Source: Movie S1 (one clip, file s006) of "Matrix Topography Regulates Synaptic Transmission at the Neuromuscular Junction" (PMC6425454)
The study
The authors grow mouse myoblasts (primary or the C2C12 line) into myotubes on Matrigel-coated poly(urethane acrylate) substrates, flat or with grooves 200 or 1600 nm wide. They plate mouse brain cortex neural stem cells on top and ask whether substrate topography affects the neuron-muscle interface.

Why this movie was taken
It belongs to the functional tests, in which cultures are filmed on an inverted microscope while glutamate (excitatory neurotransmitter) or curare (acetylcholine receptor blocker) is added. Controls are myotubes without neural stem cells. The clip has no label: drug, muscle cell type, groove width and presence of neural cells are unsure; the frames suggest a grooved substrate. Single transmitted-light view inside a black border, no fluorescent marker. Camera rate stated as 30 fps; many frames in the file are repeats. No clock or scale bar; time of drug addition is not marked.

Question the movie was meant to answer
Do the myotubes contract, where and how often, and does this change during the recording?

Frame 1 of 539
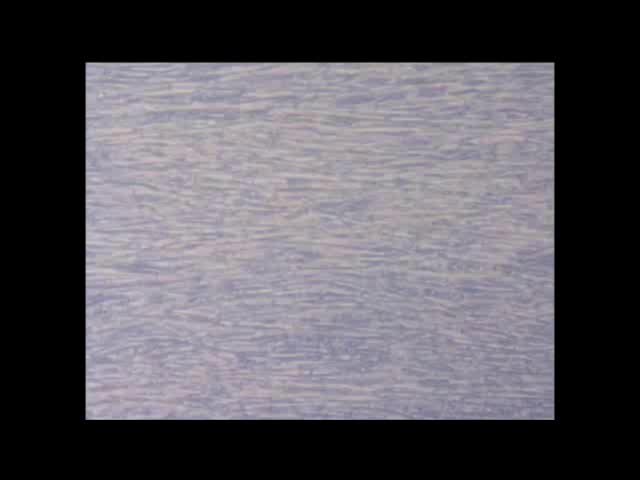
The culture is a dense sheet of mouse muscle cells, most of them probably myotubes, the long multinucleate fibres that form when myoblasts fuse. Nearly all run along one axis, with only slight waviness and a few oblique strands. This fits contact guidance, in which grooves steer adhesions and the cytoskeleton so that cells elongate and fuse end to end, though the clip does not confirm the substrate. Parallel fibres should also add their pulls along one line.

In a mature myotube, acetylcholine opens nicotinic receptors and depolarises the membrane; voltage sensors then trigger calcium release from the sarcoplasmic reticulum, and actin and myosin shorten the sarcomeres. If neural stem cells have produced neurons that drive this muscle, glutamate should excite those neurons and raise twitching, whereas curare should silence the receptor step. Cultured myotubes can also twitch without nerves, so movement alone would not prove innervation.

At the start the sheet is continuous, without obvious tears or retracted fibres. I cannot identify neurons, neurites or striations at this magnification and compression. A single frame cannot separate rest from contraction, so this one serves as the position reference: a twitch should appear as fibres sliding along their axis and springing back.

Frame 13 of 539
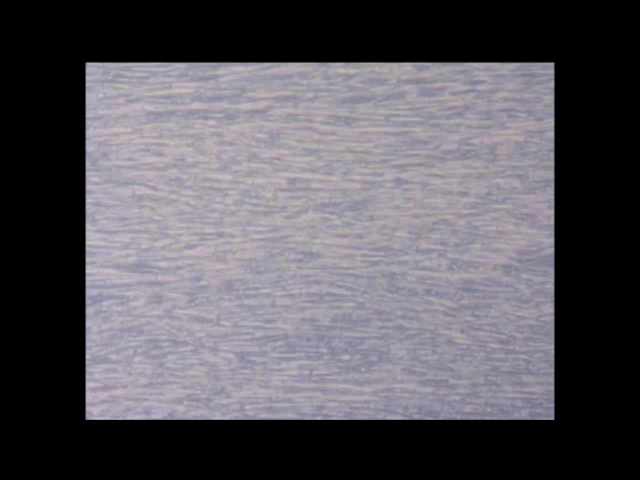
The muscle sheet makes no visible twitch in this first 0.4 s or so. Fibres and the darker gaps between them keep their places, including the oblique strands mid-field, and no group slides along the shared axis and springs back. The fibres look crisper only because the video compression settles, so that is not a cell response.

The simplest reading is that the myotubes are at rest, probably with calcium held in the sarcoplasmic reticulum and troponin-tropomyosin keeping myosin off actin. A steady, held contraction would look equally still, and very small or local shortening could be lost at this image quality.

The quiet says little about innervation or drug. Cultured myotubes often twitch about once a second or less, so a gap this short can fall between beats. It would fit curare block, a culture before glutamate, or muscle without working neural input.

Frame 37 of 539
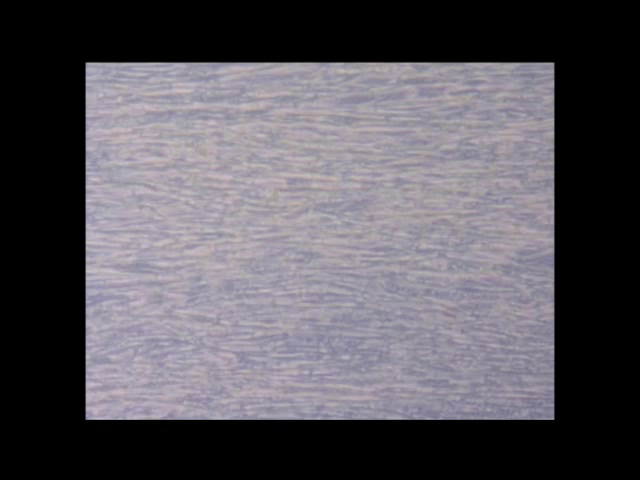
The myotube sheet still shows no twitch over this further 0.8 s. Even in the lower left part of the sheet, where the picture changes most, the hooked strand and the small dark junction between oblique fibres keep their places relative to their neighbours. The differences are in contrast and fine texture, as expected from compression, with no slide along the fibre axis and no recoil.

A twitch in cultured muscle usually takes a few tenths of a second to rise and relax, so a strong, sheet-wide one should have shown here. The fibres are therefore probably not receiving an effective trigger for calcium release, though weak or single-fibre twitches could be missed.

About 1.2 s of quiet now argues against regular, vigorous beating faster than about once a second, if playback is in real time. Slower or irregular twitching remains possible, and the stillness cannot separate receptor block from missing neural drive or immature muscle.

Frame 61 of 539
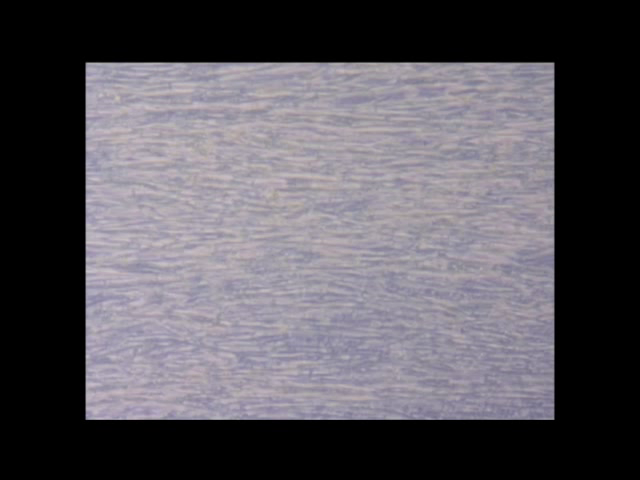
The myotubes still show no clear twitch, bringing the apparent quiet to about 2 s if playback is in real time. In the centre and lower middle of the sheet, where the picture changes most, neighbouring fibres and the dark gaps between them keep their spacing. The oblique strands stay put too, and only the fine texture flickers, without a slide along the fibre axis and recoil.

Parallel fibres anchored side by side should drag their neighbours when one group shortens strongly, so the lack of shared displacement argues against a strong contraction even in part of the sheet. The longer quiet makes steady, vigorous beating at about once a second less likely, but rarer bursts or weak single-fibre twitches could still be missed. Probably few or no fibres are reaching the calcium level needed for forceful shortening. Whether they lack a trigger, have blocked receptors or have immature sarcomeres remains open.

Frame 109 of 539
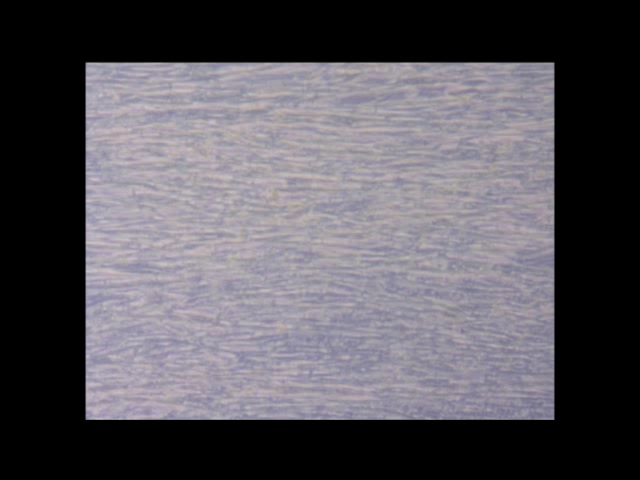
The myotubes remain quiet for another 1.6 s, extending the apparent rest to about 3.6 s if playback is in real time. In the lower left of the sheet, the hooked strand, the dark junction beside it and the looped fibre below keep their spacing. The contrast changes there come and go without any slide along the fibre axis, so they are not contraction.

The fibres also show no gradual net shift from their earlier positions. That argues against a slowly building contracture, in which calcium would stay high and the sheet would creep toward the shortening region. Regular, strong twitching at about once a second is now unlikely, although a very brief or single-fibre twitch could escape notice. The sheet is probably relaxed and without an effective trigger, but this still does not distinguish curare block from absent neural drive, immature excitation-contraction coupling, or simply a long pause between spontaneous bursts.

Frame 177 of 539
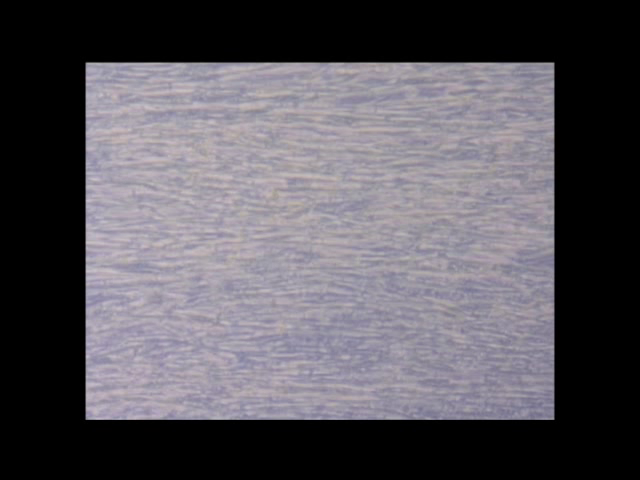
The myotubes stay apparently at rest for another 2.3 s, or about 5.9 s in all if playback is in real time. In the lower left of the sheet, the hooked strand, the dark junction and the looped fibre keep their spacing, and only their contrast flickers, so no shortening is visible.

The absence of a held displacement argues against a fused, tetanus-like contraction starting here, in which rapid firing would keep calcium high and hold the fibres short. An isolated twitch is harder to exclude, because elastic recoil of the fibres and their attachments could return everything to place within a few tenths of a second. If glutamate is already present, it is not producing an obvious sustained muscle response. The stillness would also fit curare block, missing neural input or a period before drug addition, so it does not identify the cause.

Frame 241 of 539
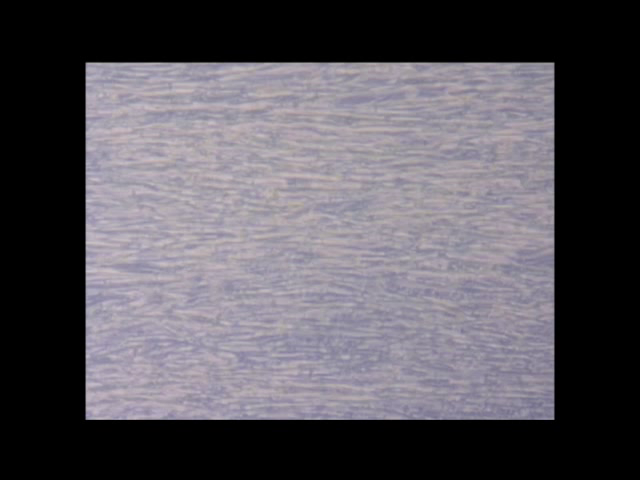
The myotubes show no visible contraction over a further 2.1 s, which brings the apparent rest to about 8 s if playback is in real time. In the lower left of the sheet, the hooked strand, the dark junction and the looped fibre keep their spacing while only fine contrast flickers, and the fibres elsewhere keep their alignment too.

The stillness shows a lack of shortening, which is not quite the same as a lack of activation. Myotubes held along their length by Matrigel on a fairly stiff polymer, and packed between neighbours, could build some tension nearly isometrically, with little movement to see. Earlier remarks that calcium probably stays low are therefore inference; a calcium indicator or force measurement would be needed to test them. No change in behaviour yet marks a drug response, so curare block, missing neural drive, immature muscle and rare twitching all remain possible.

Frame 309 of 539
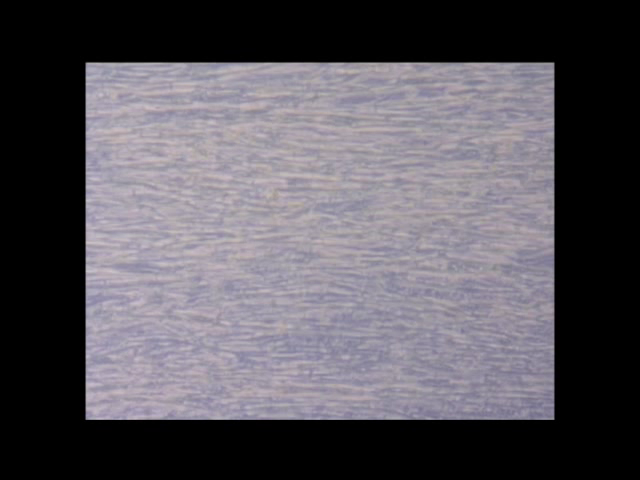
The myotubes show no visible contraction over another 2.3 s, taking the apparent rest to about 10.3 s if playback is in real time. In the centre of the sheet, the forked, oblique strands and the dark gap beside them keep their spacing from the parallel fibres around them. Only fine contrast flickers, without a slide along the fibre axis or a held shift.

The fibres also remain continuous and attached, with no sign of the retraction or tearing that strong pulling can cause in cultured muscle, so loss of anchorage does not explain the stillness. A sheet like this can look well aligned and fused yet barely twitch, because elongation and fusion come before working sarcomeres and tight coupling of voltage sensors to calcium release. Immature muscle therefore remains as plausible as curare block or missing neural drive, and a brief or single-fibre twitch could still have been missed.

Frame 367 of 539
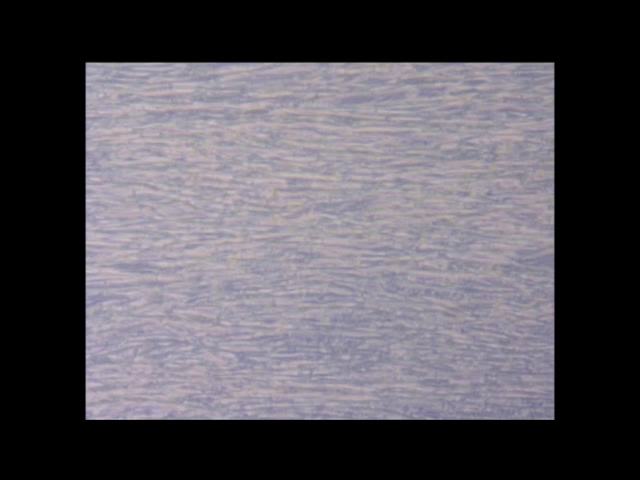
The myotubes still show no visible contraction after a further 1.9 s, for about 12.2 s of apparent rest if playback is in real time. In the lower left of the sheet, the hooked strand, the dark junction and the looped fibre hold their positions relative to the straight fibres around them, with only contrast flicker.

Mature skeletal myotubes, unlike heart cells, have little gap-junction coupling, so a beat in one fibre does not normally spread electrically to the next. Coordinated twitching would therefore need a shared trigger, such as neurons firing together, or else mechanical drag from a strong neighbour. The quiet sheet shows no sign of such shared drive, but it says less about scattered fibres firing alone, whose small, brief movements could be missed. Receptor block, absent neural input and immature muscle all remain possible, and no change in behaviour marks a drug response.

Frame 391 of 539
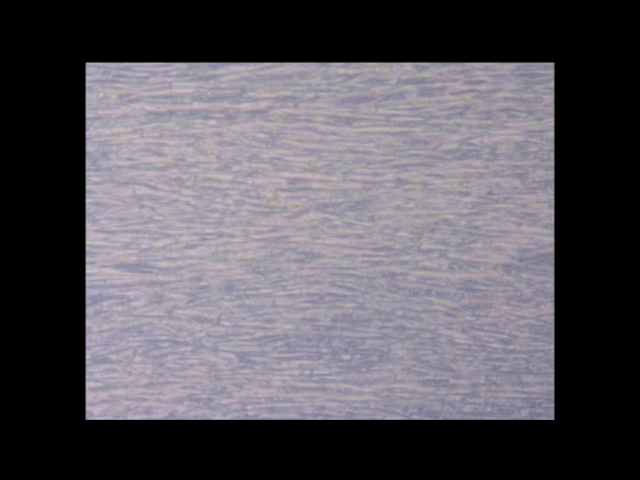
The myotubes stay at rest until about 13 s, if playback is in real time, when fibres begin to move in the last picture of this interval. The first clear displacement is on the right side of the sheet, beside the wedge-shaped gap near the edge. Fibres there slide along their shared axis by up to roughly a fifth of a fibre's width, while the far left of the sheet hardly moves. The shift differs from place to place, so it is not a simple bump of the whole dish.

The likeliest reading is the start of a contraction: calcium release probably lets myosin shorten some fibres, which then pull on their attached neighbours. Another possibility for this first small step is a jolt or ripple from adding a drug, because the time of addition is not marked and the picture brightens very slightly at the same moment. Shortening should grow and draw fibres toward a site, whereas a ripple should pass and leave the sheet where it was. The trigger is not visible, so nerve input and a spontaneous depolarisation of the muscle both remain possible.

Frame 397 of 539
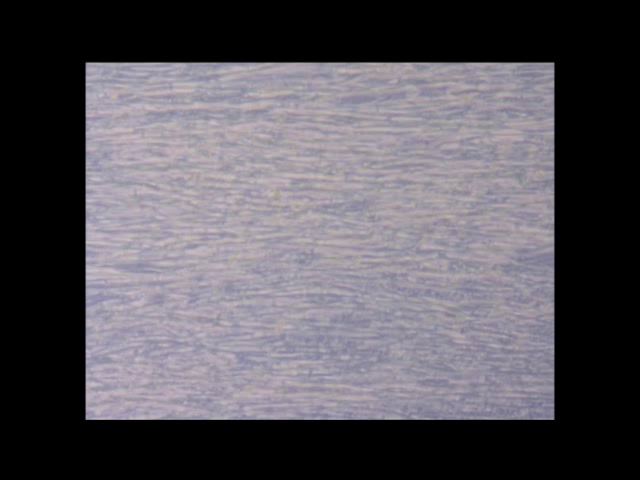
The myotubes are now contracting: within 0.2 s the movement spreads from the right side across the centre of the sheet, and more than half of the area has shifted from its resting place. Fibres in the upper centre slide furthest, by more than half a fibre's width along the shared axis. Those on the right, which moved first, are already being drawn back toward the centre, and some fibres in the lower part begin to slide the opposite way.

Movement toward a common zone from both sides is what shortening fibres would produce as they pull in their neighbours. A rigid shift of the dish would carry everything the same way, and refreshed video compression would redraw texture without moving the fibres in neighbouring groups.

The rise over a few tenths of a second suits a strong twitch or the start of a longer contraction, with calcium leaving the sarcoplasmic reticulum and cross-bridges shortening the sarcomeres. So many fibres joining so quickly suggests a shared trigger, mechanical drag on passive neighbours, or both. Glutamate acting through neurons could provide that trigger, but neither the drug nor the neurons can be seen, so this is a guess.

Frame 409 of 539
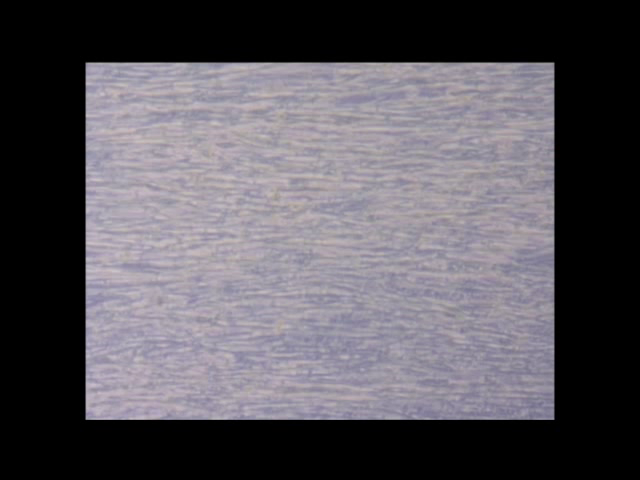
The contraction reaches its peak and begins to relax within this 0.4 s. By about 13.4 s, if playback is in real time, fibres in the upper left have been pulled toward the centre by about two-thirds of a fibre's width. Fibres in the lower half slide the other way, toward the hooked strand at lower left. The sheet therefore draws in toward at least two zones, one near the centre and one at lower left, where it shortens locally by about 2 to 3%.

Parallel fibres sliding in opposite directions show that different groups shorten at different sites, with shear between them. Alignment lets each group add its pull along one line, but it does not make the whole sheet contract as one unit. The upper left and the lower fibres peak about 0.2 s after the centre, either because they were activated later or because slack had to be taken up before the pull reached them.

In the last picture the upper centre is already sliding back. That is expected once SERCA pumps calcium back into the sarcoplasmic reticulum and stretched attachments recoil, though calcium is not reported here.

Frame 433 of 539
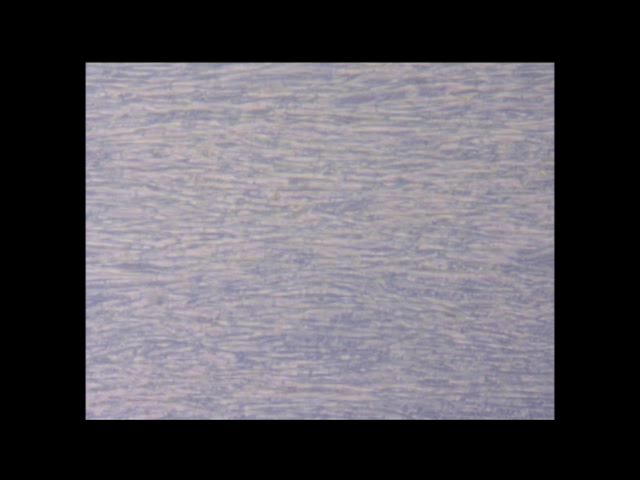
The myotubes relax, but only partly, over this 0.8 s. The upper-left fibres and the lower fibres both slide back along their axis toward where they started. By about 14.4 s, if playback is in real time, roughly half of the peak displacement remains. Most of the recoil is finished in the first 0.4 to 0.6 s, and no second contraction starts.

A fast recoil fits falling calcium and the release of cross-bridges, after which stretched fibres and their Matrigel attachments spring back. The part that remains needs another explanation. Some fibres may still hold tension because calcium or the transmitter is still present, or the pull may have slipped adhesions and rearranged the layer, so that it rests in a new place. Displacement alone cannot tell active tension from slippage.

If glutamate set this off, it would most likely have worked through neurons. In other co-cultures, a glutamate-receptor agonist made motor neurons drive action potentials in myotubes, and the authors used it because those receptors are found on motor neurons and not on myotubes [PMC4672046]. Cortical stem cells would have to supply some cholinergic neurons for the same route to work here, which this clip does not show.

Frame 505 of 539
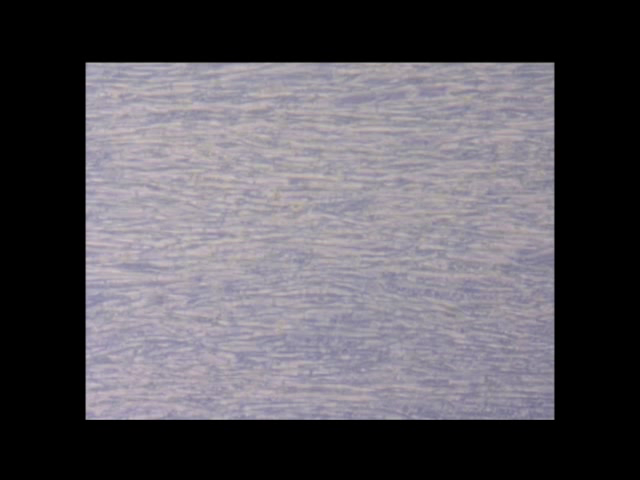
The myotubes hold their new positions for this 2.4 s, with no second contraction up to about 16.8 s if playback is in real time. The upper-left fibres stay displaced toward the centre by roughly half of their peak shift. The lower fibres ease back a little further, and the centre creeps slightly the other way, mostly in the first half of the interval. These slow adjustments are much smaller than the contraction itself.

A sheet that stops recoiling and then holds still has reached a new mechanical balance. Either some fibres keep a steady pull, as in a contracture with lasting calcium or continued receptor activation, or the fibres are relaxed but have settled in slightly different places after the pull. A train of twitches is not seen, so the trigger probably did not continue as repeated, separate volleys. If transmitter is still present, receptor desensitisation or inactivated sodium channels could prevent further twitches, as happens in other preparations, but that is a guess. Brief movements of single fibres could still be missed.

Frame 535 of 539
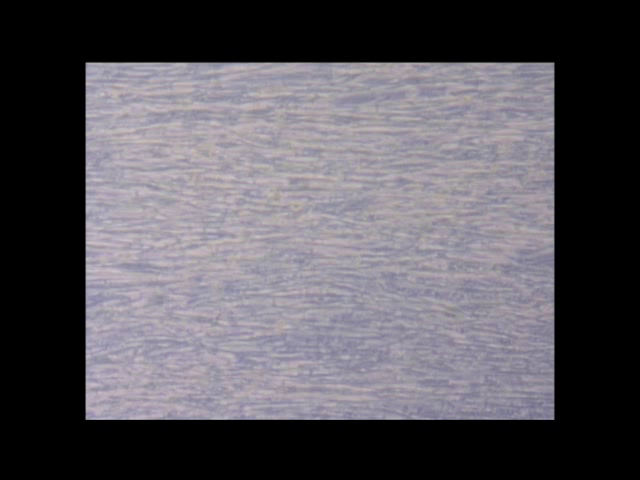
The myotubes remain still in this last second, holding the displaced layout left by the one contraction at about 13 s. The upper-left fibres still lie toward the centre by a little over half of their peak shift, and there is no further recoil, creep or second twitch by about 17.8 s if playback is in real time.

For the movie's question, the sheet contracts clearly once, along the fibre axis and over more than half of the visible area. It draws in mainly near the centre and at lower left, then relaxes partway. One event gives no rate. Behaviour does change, from about 13 s of rest to a contraction and then a held shift, which would fit a response to an added stimulant. It does not suit curare as the sole cause, because blocking acetylcholine receptors should not start a contraction.

The fibres can evidently shorten, so the sheet as a whole does not lack working contractile machinery. Whether neurons triggered it stays open. Repeating the stimulus with curare already present would test the acetylcholine step, myotubes alone would test the need for neural cells, and adding plain medium would show whether a mechanical jolt is enough.

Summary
The culture is a dense sheet of mouse muscle, probably mostly myotubes, aligned along one axis, as expected if grooves guided their elongation and fusion. In such muscle, acetylcholine or a spontaneous membrane depolarisation triggers calcium release from the sarcoplasmic reticulum. Actin and myosin then shorten the sarcomeres, and calcium reuptake lets the fibres relax. Glutamate could act indirectly by exciting neurons that release acetylcholine; curare would block the muscle's receptors.

The sheet rests for about 13 s, if playback is real time, and then contracts once. Movement appears first on the right side (frame 391), crosses the centre 0.2 s later (frame 397) and peaks at about 13.4 s (frames 403 to 408). Upper-left fibres are pulled toward the centre by about two-thirds of a fibre's width, while lower fibres slide the opposite way. The sheet recoils by about half within 0.8 s (frame 433) and keeps the rest of the shift to the end. It stays continuous and attached. Calcium and membrane activity were not measured.

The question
The movie answers the question in part. The myotubes contract once, over more than half of the visible area, drawing in mainly near the centre and at lower left by about 2 to 3% locally. One event in 18 s gives no rate. Behaviour changes from rest (frames 1 to 390) to contraction (391 to 408), partial relaxation (409 to 433) and a held shift (433 to 535). Fibre groups sliding in different directions, and the lasting shift, argue against a dish bump or compression. New pictures arrive only about five times a second, so faster or single-fibre twitches could be missed. A slight brightening begins with the movement and may mark fluid addition, but drug, timing and neural cells are unknown. A stimulant such as glutamate would fit better than curare; a spontaneous contraction or a response to a mechanical jolt remains possible.

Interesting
1. Neighbouring parts of one aligned sheet slide in opposite directions. Separate groups of fibres probably shorten at different sites and shear past each other, perhaps because each has its own trigger or anchorage. I am confident of the opposite motion, not of its cause. Calcium imaging together with strain mapping and receptor-cluster staining would show whether the shortening sites match sites of input.

2. About half of the displacement persists for more than 3 s after the recoil. Fibres may still hold tension, as in a contracture, or adhesions may have slipped. I am confident of the held shift; the cause is a guess. Washing out the drug or blocking myosin with blebbistatin should return the fibres only if tension is active.

3. The sheet shows no repeated beating before or after the one contraction. Other workers find that C2C12 myotubes rarely contract robustly on their own in conventional culture [PMC4650824], so a single wide event after long rest makes an outside trigger attractive. Confidence is moderate. Comparing glutamate with plain medium, with and without neural cells and curare, would test this.

